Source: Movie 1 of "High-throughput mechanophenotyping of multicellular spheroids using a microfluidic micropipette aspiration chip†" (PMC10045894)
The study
The authors built a transparent PDMS chip that applies the principle of glass micropipette aspiration to several multicellular spheroids in parallel, in order to study the mechanics of spheroids made from different cell lines.

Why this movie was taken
It is an example of a full measurement. Spheroids of HEK293T cells (human embryonic kidney line) sit in a row of 8 parallel pockets, each 250 µm wide. Each pocket opens at its top in this view into a narrow aspiration channel, 50 µm wide and about 50 µm tall. Recording starts before the outlet vial is lowered to apply a hydrostatic pressure of 700 Pa. The chip walls were coated with Pluronic to prevent cell adhesion. Brightfield, top view, 5x objective, 37 °C, no fluorescent marker. One frame about every 5 s for about 5 min; elapsed time is printed at lower left. Scale bar 200 µm.

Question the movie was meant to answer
How do the spheroids in the different pockets behave over time under the applied pressure?

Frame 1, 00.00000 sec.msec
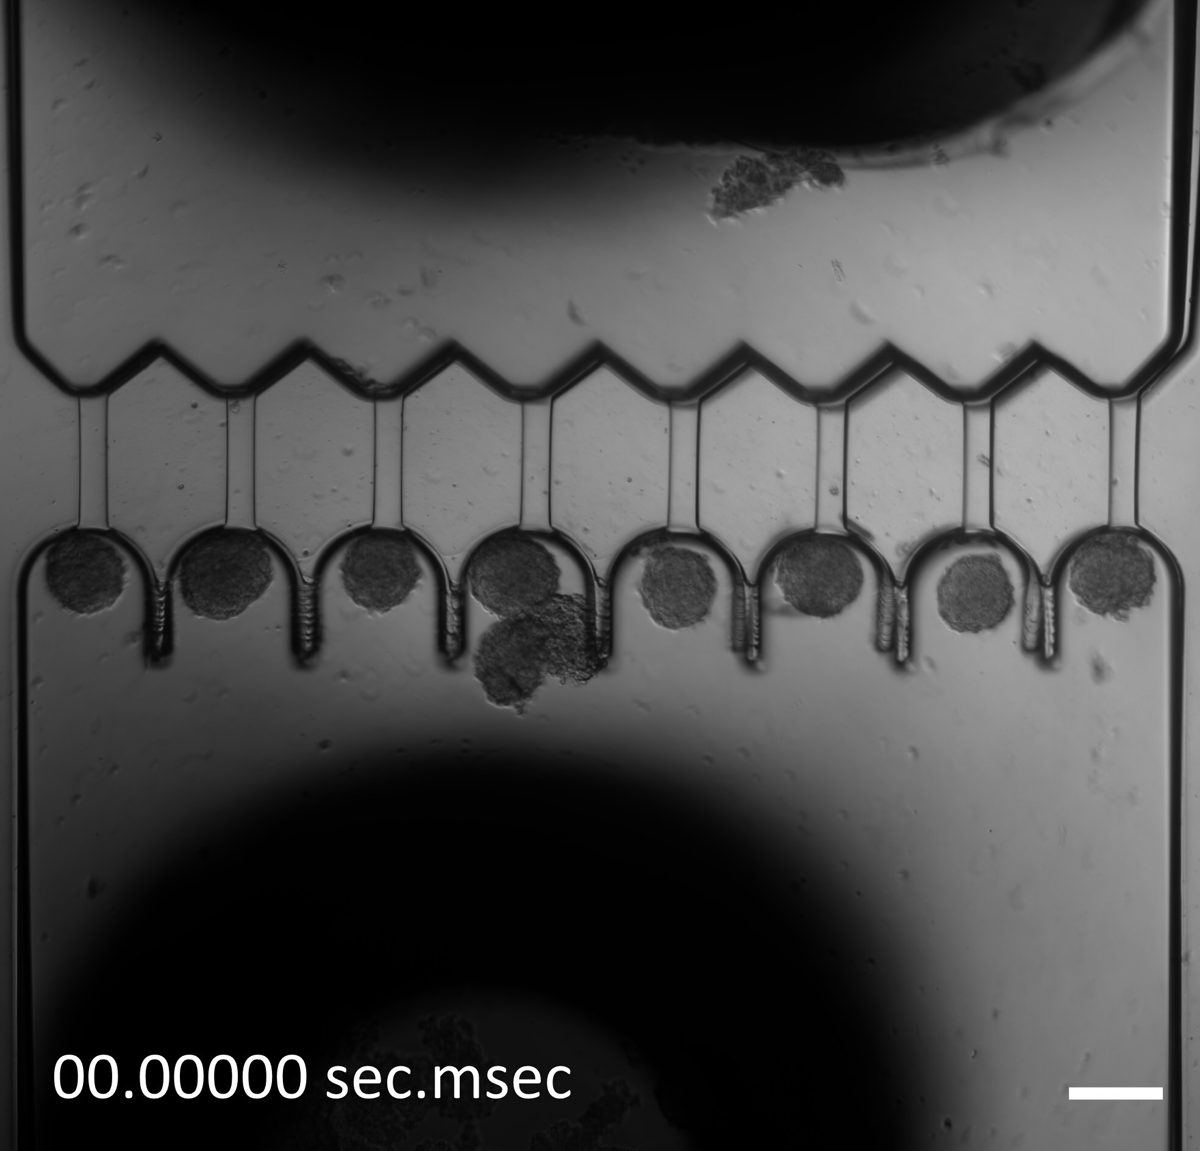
Each HEK293T spheroid is a small living tissue. From other work, such aggregates are held together mainly by cadherin adhesions (chiefly N-cadherin in this line), while the actomyosin cortex under each membrane resists deformation. Together, adhesion and cortical tension give the aggregate an effective surface tension that rounds it up. Suction that exceeds the opposing capillary-like stress should draw tissue into the channel. In other aggregates there is first a quick elastic deformation, as cells and their cortices stretch, then slow viscous creep, as cells change neighbours. The experiment will probe both by following how far each tongue of tissue advances at 700 Pa; the Pluronic coating should keep wall adhesion from slowing or driving it.

At present the spheroids are at rest. All eight channels are empty of tissue, and the spheroids are compact and nearly round, roughly 150–200 µm across, with slightly bumpy margins where surface cells protrude. They are therefore several times wider than the 50 µm channel and must deform to enter. Most lie against the pocket mouth, but the fifth and seventh from the left sit slightly back and have not sealed it. The fourth pocket also holds looser, irregular cell clumps behind its spheroid, which could alter its loading. The spheroids differ in size, so their responses may differ too.

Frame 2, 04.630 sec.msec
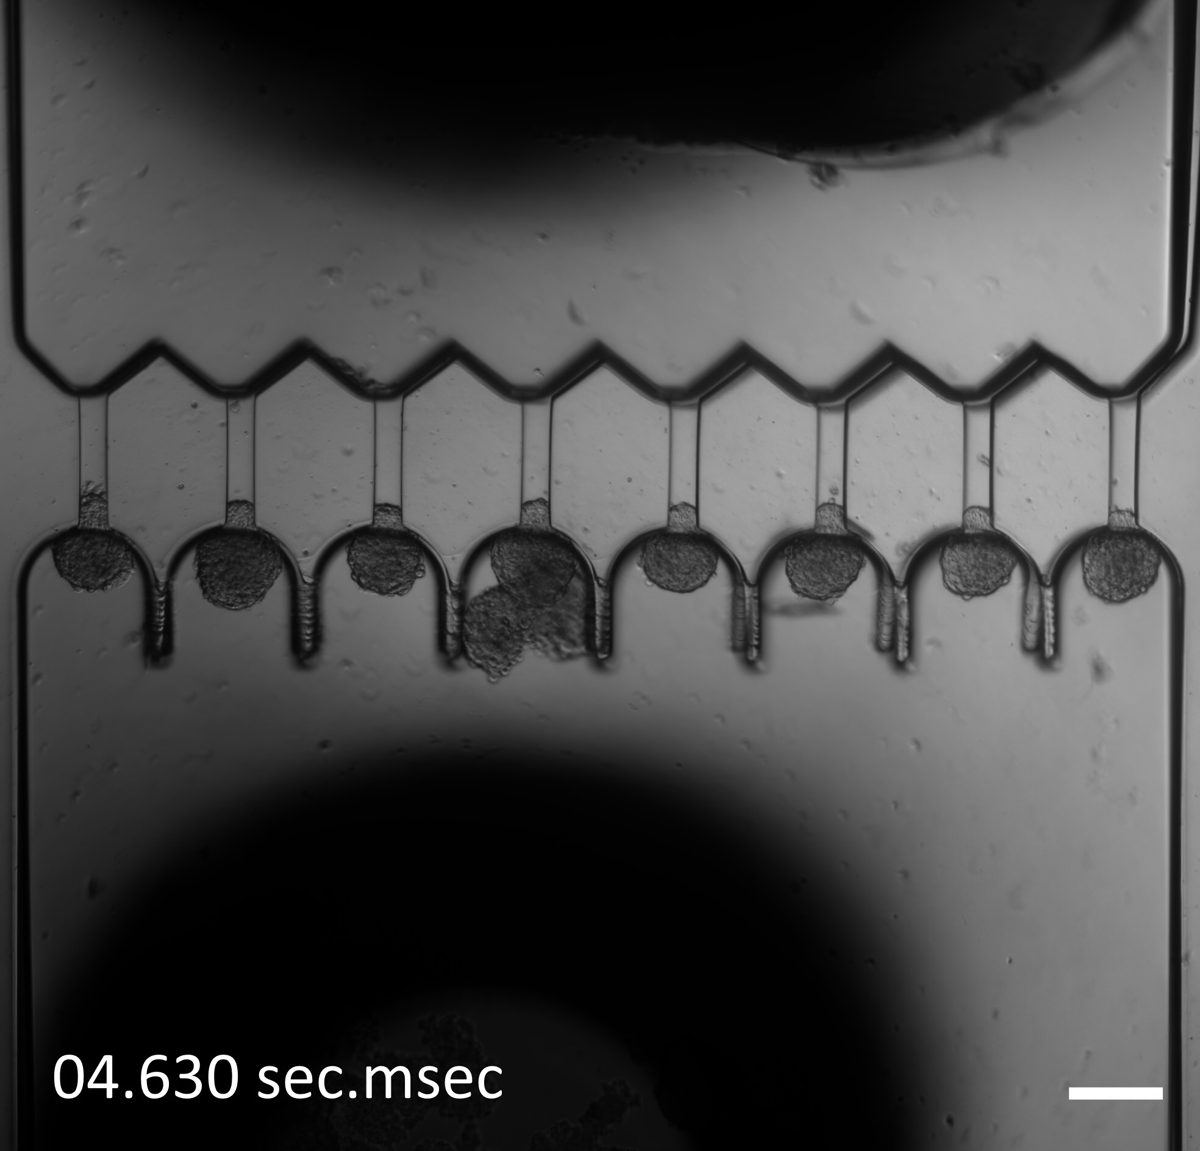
The suction is now on, and all eight spheroids have yielded: within one interval of under 5 s each has pushed a tongue of tissue into its channel. Six tongues are about 55–65 µm long, all well beyond the channel's half-width, so 700 Pa exceeds the surface-tension threshold for entry. An advance of 10 µm/s or more is too fast for crawling or for much neighbour exchange. It fits the elastic phase, with cells and their actomyosin cortices stretching while cadherin contacts mostly hold, though a single interval cannot exclude some early flow.

The fifth and seventh spheroids have been carried forward and now plug their mouths, and the bodies outside sit flattened against the pocket walls. Six similar tongues from spheroids of different size suggest broadly comparable stiffness, but two stand out. The first is longest, about 75 µm to its compact front, with ragged cells beyond it, probably because weakly attached surface cells are being pulled loose. The eighth is shortest, about 43 µm, so it may be stiffer, more tightly tensioned or seated slightly later. In the fourth pocket, the loose clumps have shifted and still press on the spheroid, so its reading remains doubtful.

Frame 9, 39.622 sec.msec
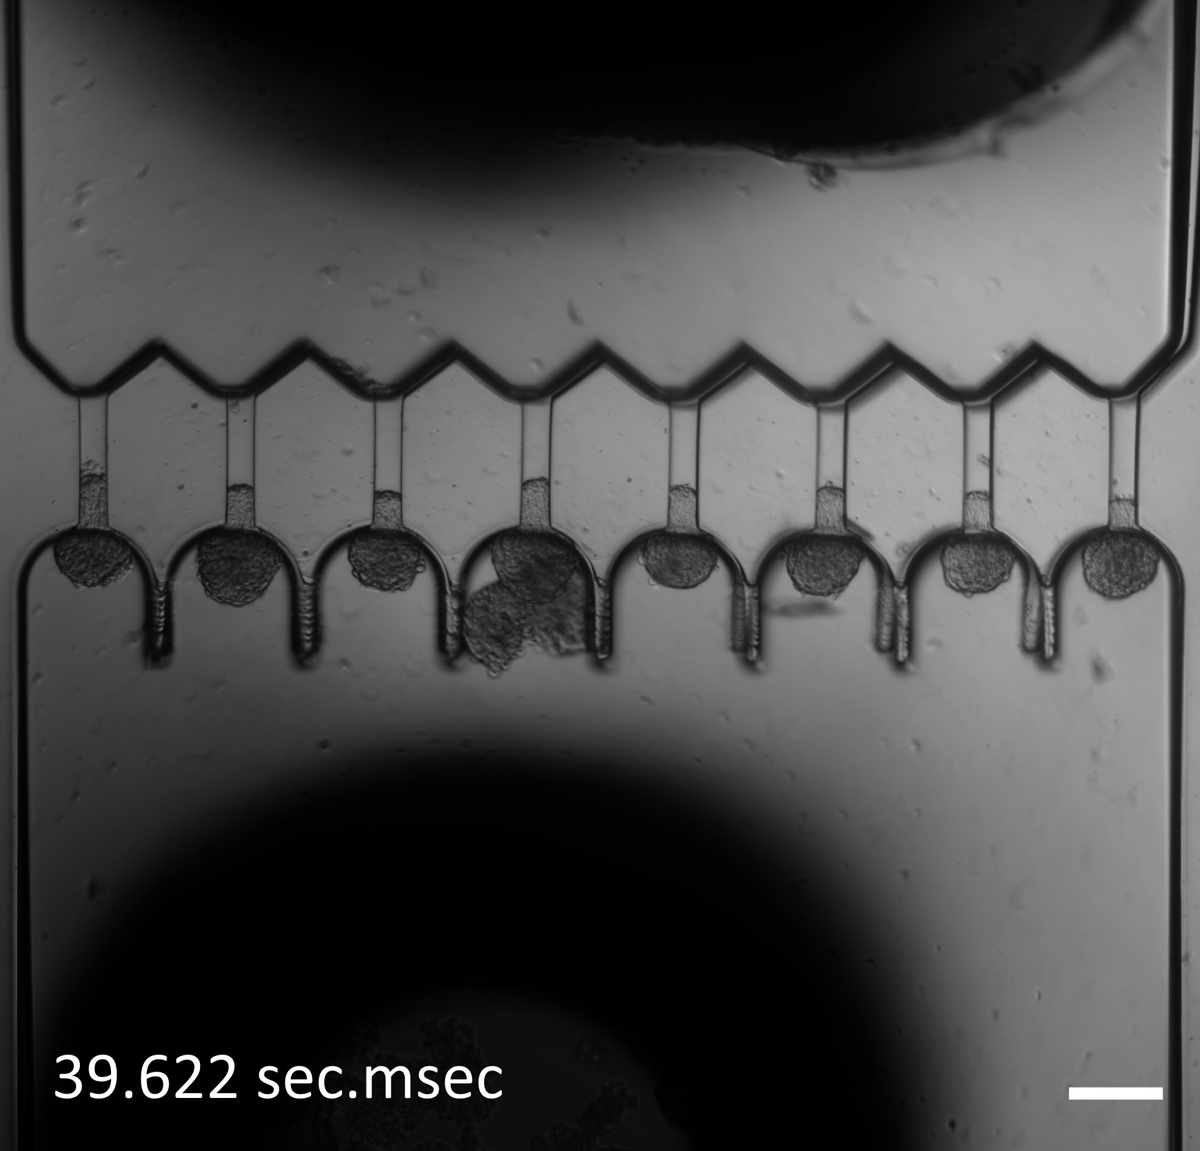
The spheroids are now shifting from quick stretching towards slow creep. Every tongue has lengthened by about 25–45 µm, to roughly 68–117 µm, but well over half of that gain came in the first 10 s and the fronts have since slowed to about 0.3–0.5 µm/s. Under a constant load this slowing fits a viscoelastic tissue: cortices approach their stretched shape, then further advance probably requires cells to slip and exchange neighbours, though individual exchanges cannot be resolved here. Some early gain could also reflect pressure still settling.

The tongues remain continuous with the bodies, which shrink slightly as they supply tissue, so cell–cell adhesion is holding. In the first channel, loose cells still sit ahead of a compact column, so the column's front is the safer measure.

The impression of comparable stiffness weakens further: the eighth tongue gains least and stays shortest, while the fourth has gained most. In the fourth pocket, the clumps have been drawn about 10 µm towards the mouth and packed closer behind the spheroid, leaving its reading ambiguous.

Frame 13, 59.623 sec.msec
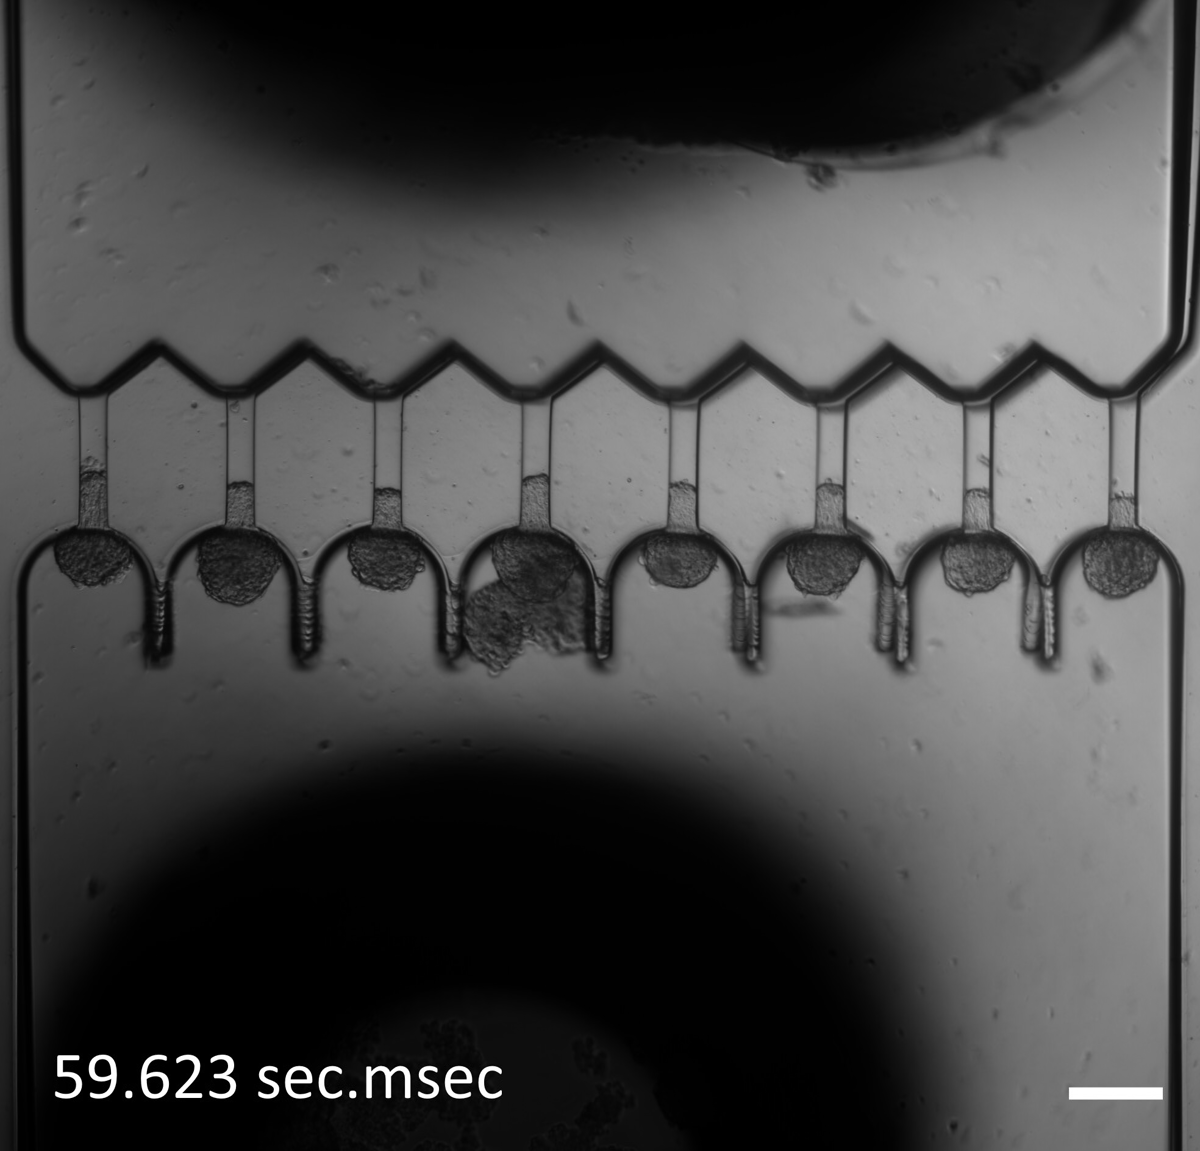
The spheroids have settled into slow creep: over these 20 s every tongue advances only about 4–8 µm, roughly 0.2–0.4 µm/s, with no sudden jumps. This is less than one cell diameter, so the tissue need not have exchanged many neighbours. Cells are probably sliding slightly against one another as cadherin contacts and cortical actin remodel under load, although residual slow stretching would look similar over so short a time.

The bodies barely change because this gain draws in only about 1% of a spheroid's volume or less. The tongues stay continuous and their fronts compact, so adhesion still carries the load. In the first channel, the loose cells keep their place just ahead of the column rather than being swept away, suggesting they remain tethered or that little fluid leaks past the plug.

The eighth tongue remains shortest and also creeps most slowly, 4–5 µm against about 5–8 µm elsewhere. The margin is small, but its lag may reflect more than early entry: higher viscosity, surface tension or wall friction could each slow it.

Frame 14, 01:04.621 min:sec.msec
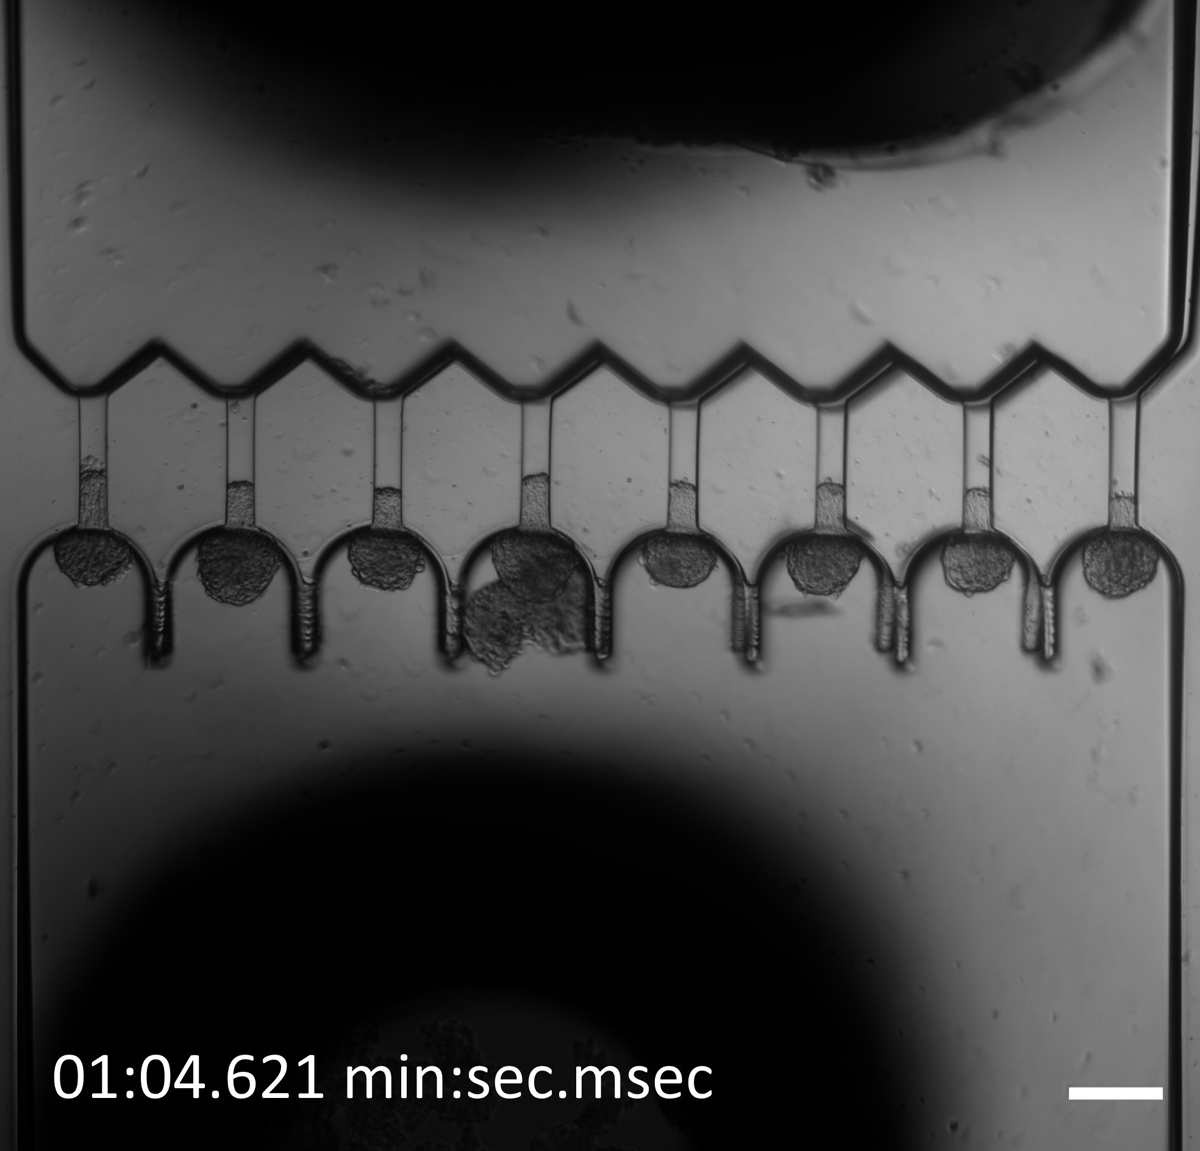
The spheroids show no obvious change to the eye over these 5 s, yet they are still creeping: each front and the tissue behind it advances only about 1–2 µm, a small part of one cell. The stillness is therefore only apparent, and the rate matches the creep just before.

The interval excludes any sudden slip or detachment large enough to see: all eight tongues remain joined to their bodies, and the loose cells ahead of the first column keep their lead. Cell–cell adhesions are therefore still carrying the sustained load at tissue scale, while any cortical remodelling or contact turnover beneath is too small or slow to resolve. The clumps behind the fourth spheroid move by no more than about half a micrometre, too little to interpret, and their contribution to its loading remains unknown.

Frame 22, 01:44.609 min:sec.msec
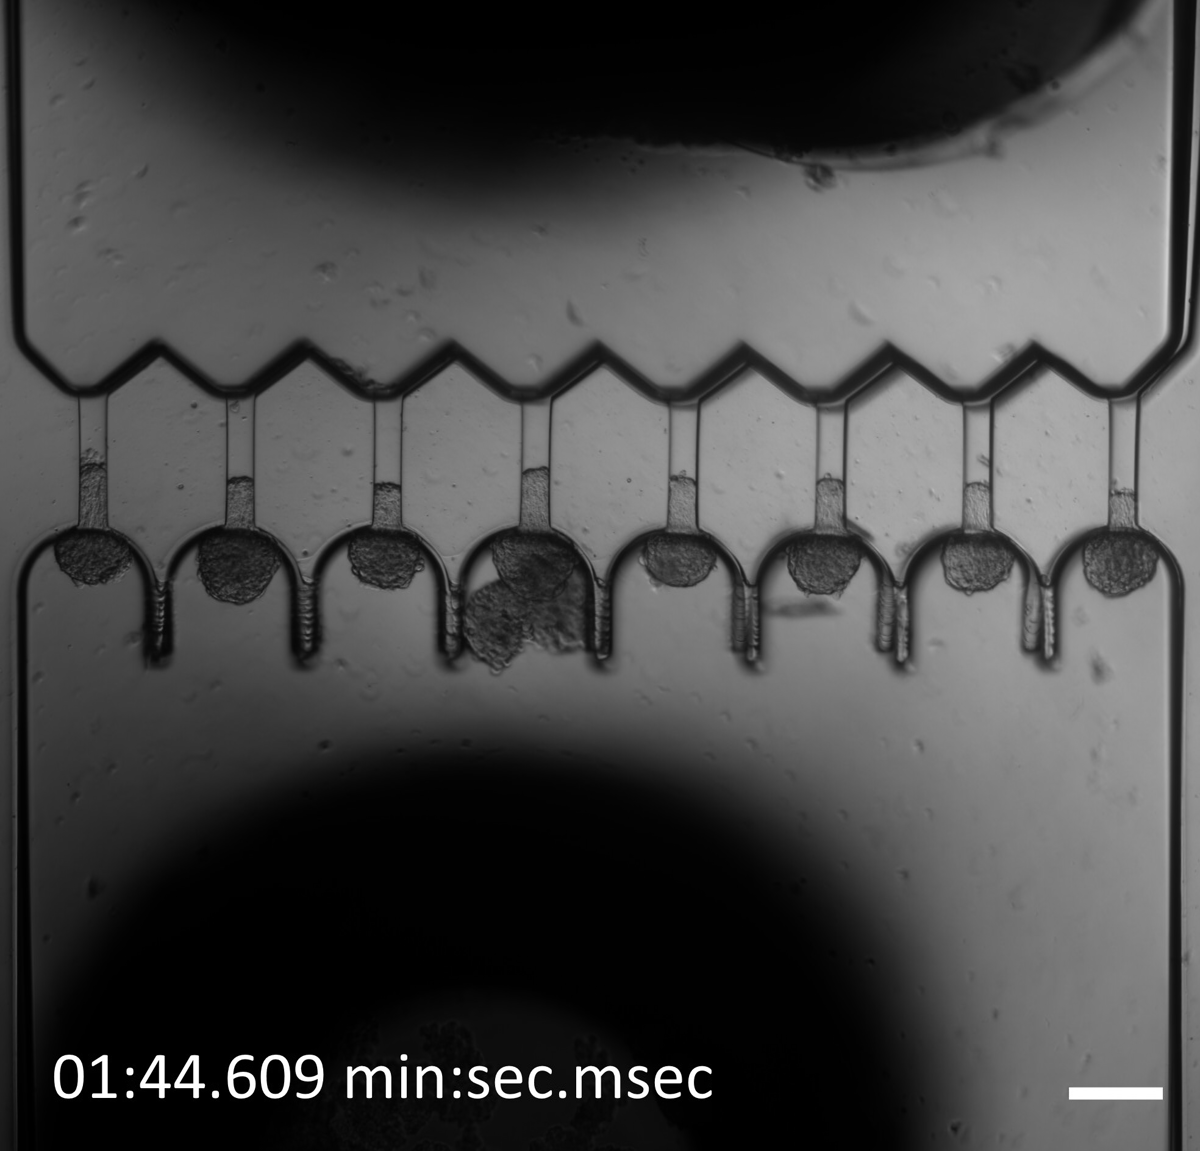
The spheroids keep creeping. Over these 40 s every tongue advances gradually by roughly 8–15 µm, about 0.2–0.4 µm/s, with no burst or slip. Most fronts are somewhat slower than between 40 s and 1 min, so leftover elastic stretching may still be fading beneath the viscous flow.

Tissue at the rear of most tongues moves almost as fast as tissue near the front. The column therefore slides along the Pluronic-coated wall nearly as a block and lengthens mainly because new tissue enters at the mouth. Since about 40 s, creep has carried the fronts roughly one cell diameter or more, so neighbour exchange is now more plausible, probably concentrated where cells converge on the mouth, with cadherin contacts breaking and re-forming. No individual exchange is resolved.

The first and fourth tongues gain most and the eighth least, so its slower creep persists, though the fourth's clumps confound its reading; they follow its body by a few micrometres. The bodies outside look almost unchanged, because this step draws in only about 1% of a spheroid's volume. Behind the fifth body a small out-of-focus patch of cells begins to show, either uncovered as the body moves forward or loosening from it.

